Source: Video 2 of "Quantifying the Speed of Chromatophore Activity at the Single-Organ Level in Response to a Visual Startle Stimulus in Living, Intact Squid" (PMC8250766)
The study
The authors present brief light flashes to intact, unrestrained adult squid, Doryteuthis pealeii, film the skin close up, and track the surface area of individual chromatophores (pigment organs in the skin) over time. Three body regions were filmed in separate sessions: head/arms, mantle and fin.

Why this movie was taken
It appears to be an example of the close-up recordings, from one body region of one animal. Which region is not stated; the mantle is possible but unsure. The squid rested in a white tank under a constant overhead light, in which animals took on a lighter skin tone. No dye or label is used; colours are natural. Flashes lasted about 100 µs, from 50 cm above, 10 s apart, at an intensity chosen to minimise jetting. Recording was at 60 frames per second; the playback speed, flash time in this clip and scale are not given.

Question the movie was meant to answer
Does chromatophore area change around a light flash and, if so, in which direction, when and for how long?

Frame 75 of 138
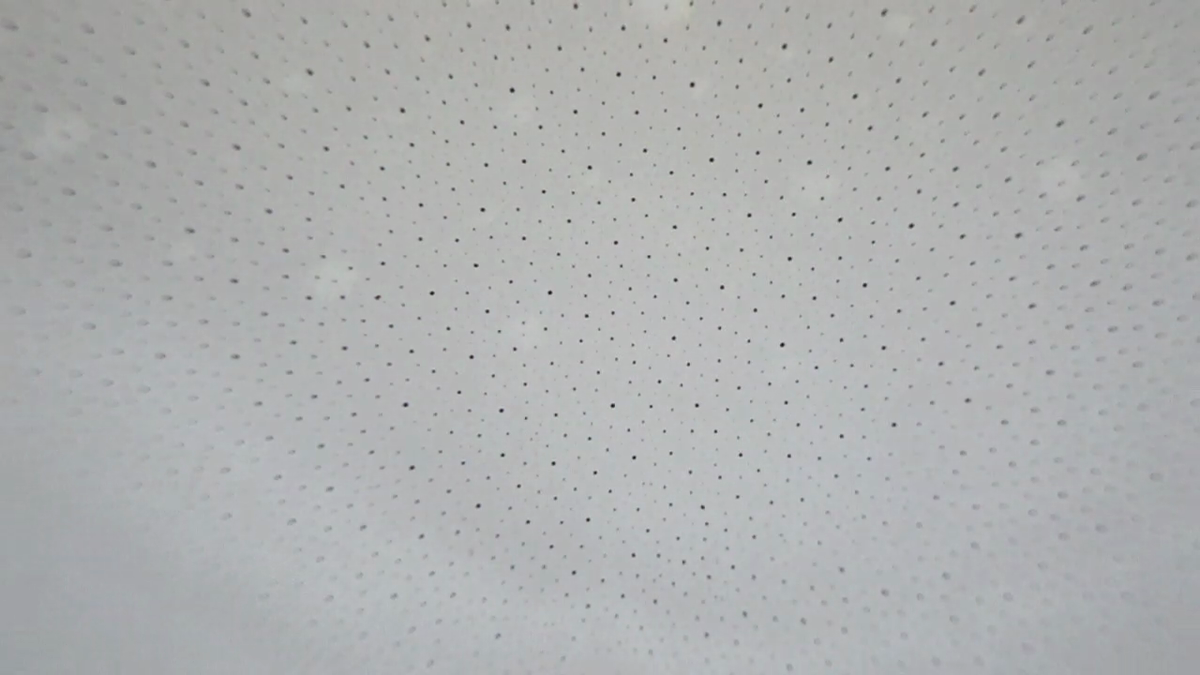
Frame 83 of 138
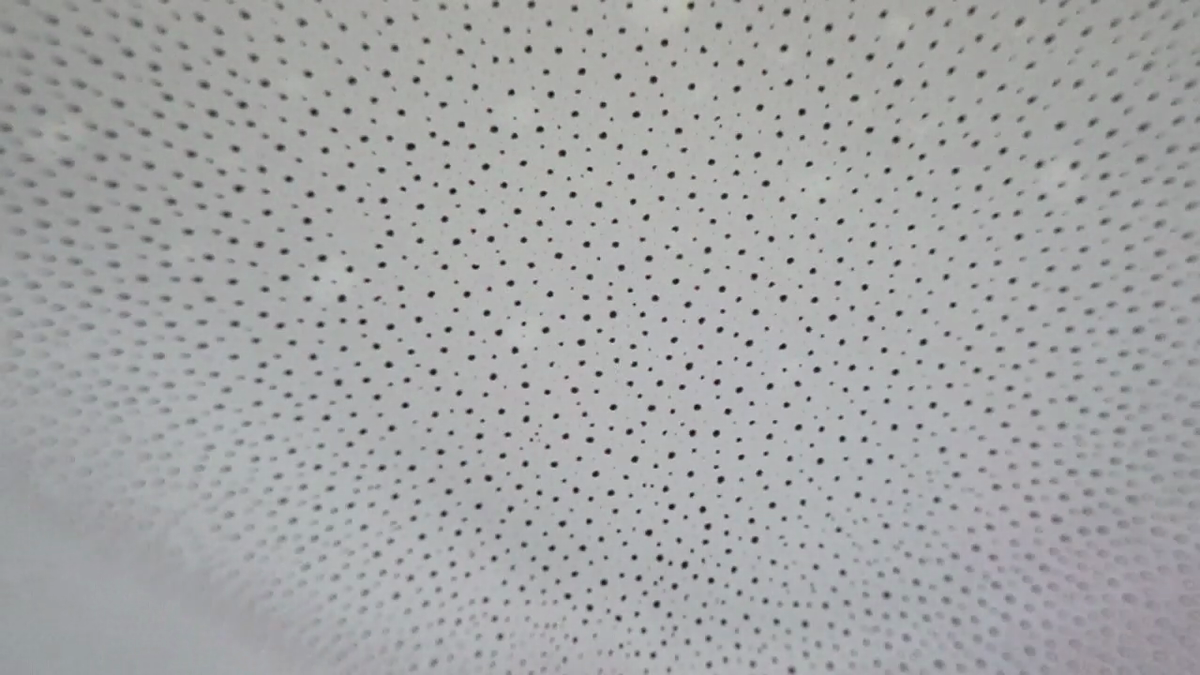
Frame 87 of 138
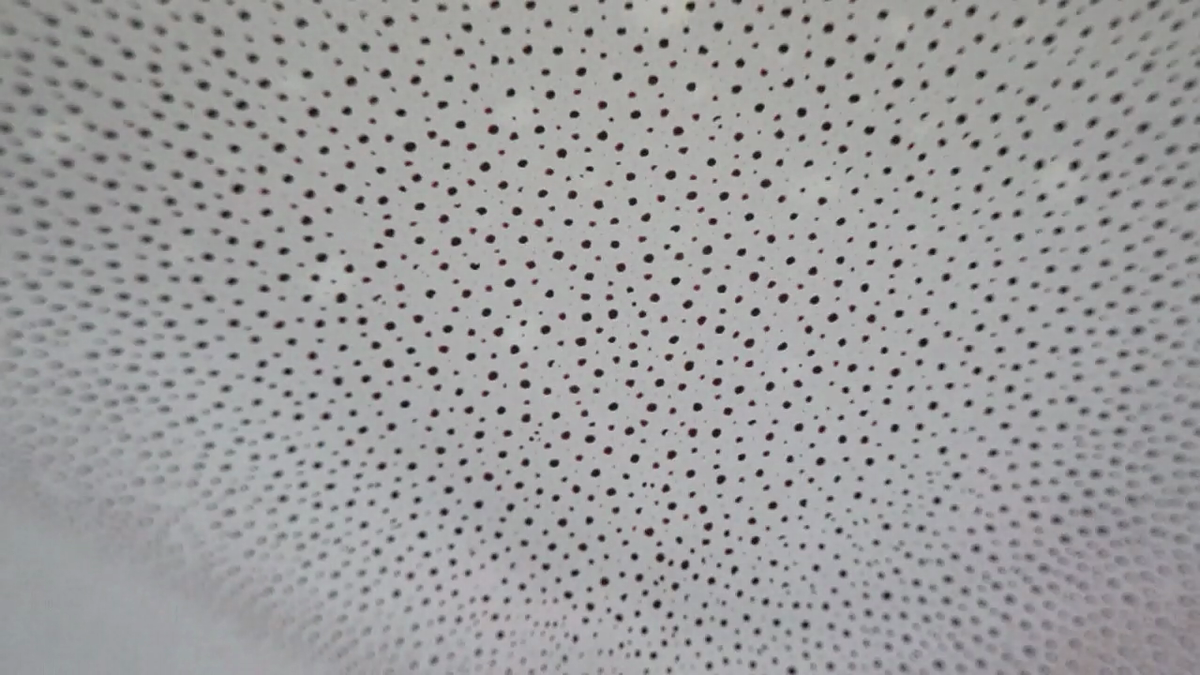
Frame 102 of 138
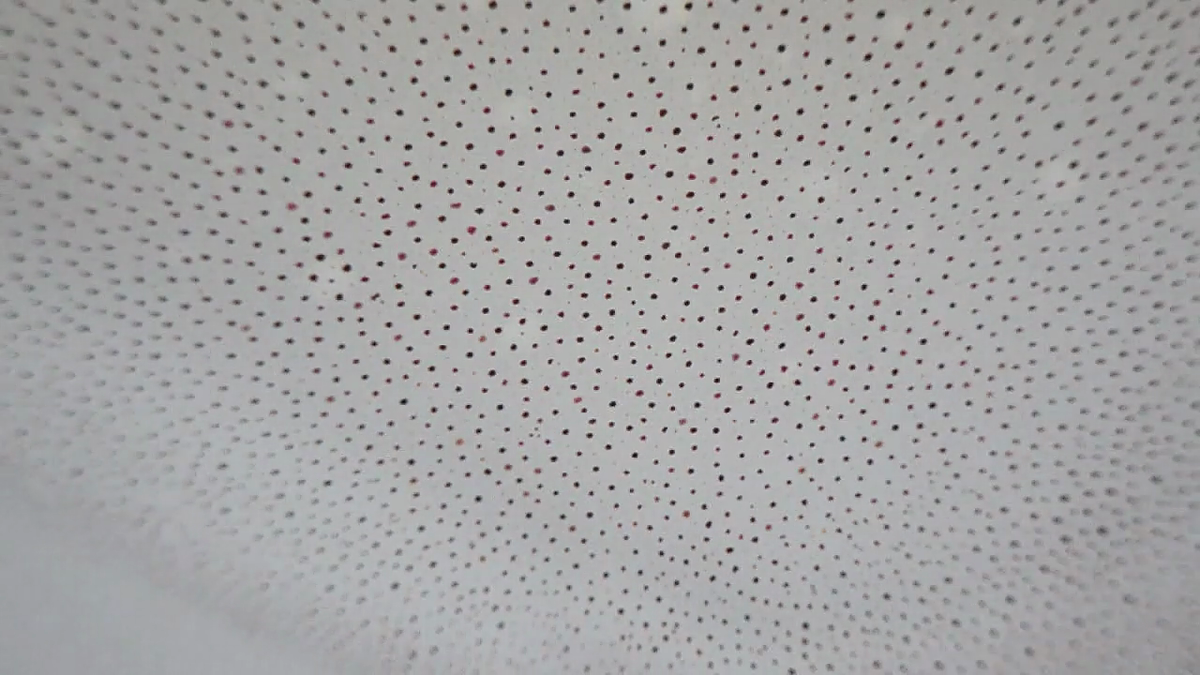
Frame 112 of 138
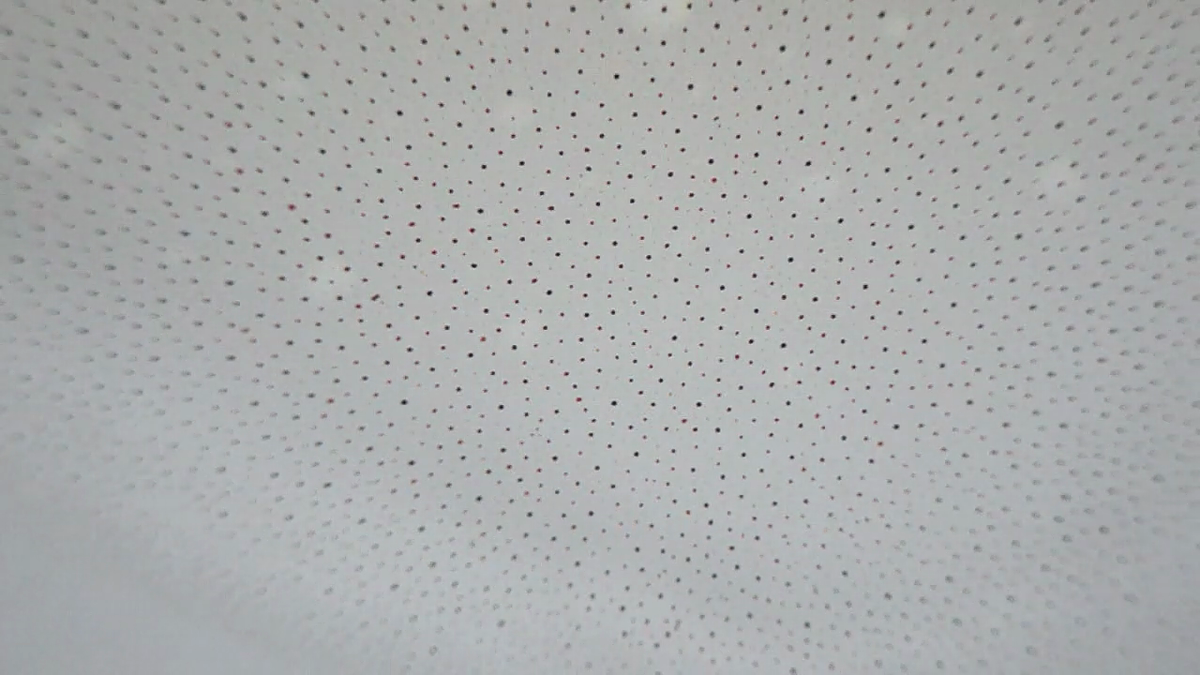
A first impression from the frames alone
Red chromatophores relax later than dark ones in the same twitch. Seen: the sacs open together. As they shrink (frames 98-114), red organs stay conspicuous while neighbouring dark ones have already become small, and the difference fades by about 118-130. The notes report a lag of about four file frames for red sacs matched to dark ones for resting and peak size. Known: in squid, pigment classes can differ in age, size and innervation. Inferred: red organs may have slower muscle relaxation, a less stiff sac or a longer motor burst. A fast flash could then produce a brief hue sequence, dark first and redder later. The background does not predict this class difference.

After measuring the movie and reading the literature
Redder squid spots twitch slightly later than dark
After one light flash in one squid, the redder skin pigment organ closed later than a size-matched dark neighbour in 35 of 37 pairs, by about a hundredth of a second, and most also opened slightly later; the only other usable movie did not repeat it.

Squid skin carries pigment organs of several colours, each a sac pulled open by muscles. The first reader saw that after a flash red sacs stayed open while dark neighbours had already shrunk. What follows rests on one flash in one animal, and the one other testable movie did not repeat it: in Video 1, 84 matched pairs gave no significant lag in closing (+0.8 file frame, p 0.28) and reds opened earlier, not later (-1.4, p 5e-4). That test used a fixed threshold on crowded, partly open organs, which biases opening in just that direction, so it neither supports nor cleanly refutes.

In the main movie the effect is clear. I tracked 696 organs with an outline at half of each organ's own darkness, so that pale and dense sacs are treated alike. Against a nearby dark organ of similar resting and peak area, the red organ closed later in 35 of 37 pairs (median +2.9 file frames), while dark-dark pairs differed by 0.1. The lag holds whenever hue is scored (+1.8 to +3.0) and in every third of the field. Matching is not perfect: reds remain about 1 px^2 smaller at rest, near the blur limit.

The interpretation needs changing. Reds also reach half-expansion later, in 34 of 37 pairs (+1.4), and late-opening reds are the late-closing ones (rho 0.77, n=122). About half of the "late relaxation" is thus a delay of the whole twitch. The rest is a broadening of 0.9-1.6 frames that depends on the contour; in one contour the time from peak to half-closure hardly depends on redness. Slower relaxation as such is not shown. The clip is slowed about fourfold with blended frames, so the closing lag is about 8-12 ms, under one camera frame.

Could it be optical? Simulated identical movement with different pigment density shows that a fixed threshold fakes up to three frames of later closing with earlier opening; the half-darkness outline errs by at most 0.7 frame. Later opening therefore argues against a purely optical cause, though methods prone to that bias lose or reverse the opening delay, and the eye's impression is exaggerated.

Cause is untested: drive, muscle or sac. Hue is a continuum, so redness may mark age or stretch rather than class.

The paper pools colours, plots one curve per region and response direction, and states a 16.67 ms error. The nearest other paper, PMC13345625, reports single-colour motor units and fast expansion with slower recoil, but no red-versus-dark order in the passages read. Classical nerve-muscle papers were unreadable and may hold it. Next: repeated flashes at higher frame rate, and nerve shocks in excised skin.

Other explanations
1) Photometric artefact (dilute red pigment stays countable when spread). Explains part of the visual impression and of a fixed-threshold lag (unmatched red-dark half-fall gap 5.5 frames fixed vs 4.0 half-contour; simulation). Against as sole cause: it predicts earlier rise, while half-contour rise is later in 34 of 37 pairs. About 10%.
2) Size/amplitude: reds are smaller (peak 38 vs 51-63 px^2) and small organs fall later (rho -0.47). Against: matching leaves +2.9 frames. For: residual resting-area mismatch of 1.0-1.3 px^2 persists near the blur floor. About 15%.
3) Redness marks stretch or age, not a pigment class: hue is a continuum with no gap (a check scatter). Redness survives the peak/rest ratio as covariate, but resting size is blur-limited. About 30%.
4) Spatial sweep, focus or tracking: lag in all thirds of x and y; dark-dark pairs +0.1. About 3%.
5) Frame blending or codec colour lag: blending is common to all organs; lag also in the least-absorbed-channel contour. About 3%.
6) Longer central burst versus peripheral mechanics: not separable here.
(1-5 rival different parts of the claim and are not exclusive.)

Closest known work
Nearest opened: PMC8250766 (source): same species, flash and twitch; timing pooled over colours. Left as new: the red-after-dark order within a twitch, in one flash only.
PMC13345625 (opened, keyword passages): Euprymna/Sepia; expansion faster than relaxation, motor neurons innervate organs of one colour, young light organs inactive or independently controlled; no red-versus-dark latency in the passages read.
PMC12303566 (opened, passages): tracking tool, colour classification, darkening with age; no class kinetics seen.
PMC3069962 (opened, passages): Sepioteuthis, black chromatophores only; quick expansion, slower retraction.
PMC6397165 (opened, passages): D. pealeii yellow, red, brown organs; proteins and optics, not timing.
PMC5331055 (opened, passages): layers and sizes of the three colours; no class kinetics in the passages read.
Not readable here, so untested: Florey 1966/1969, Florey & Kriebel 1969, Dubas & Boyle 1985, Dubas et al. 1986, Hanlon 1982, Bell et al. 2013; any could already hold a colour-class speed difference.

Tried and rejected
Fixed-threshold area and integrated absorbance: bias the lag (later fall, earlier rise), and red-channel sums reverse the rise, so not used for the claim. Spatial sweep and clustering of late reds: rejected. Video 1 replication: no significant fall lag, rise reversed; matching imperfect (reds rest +3.5 px^2 more expanded, p 4e-6, and peak 5.3 px^2 smaller, p 0.002). Its raw red curve falls less far, but is not counted as support because those reds start more expanded. Half-contour method not applied to Video 1 (no calls left). Videos 3 and 4 unusable for hue. Literature searches gave no direct match.

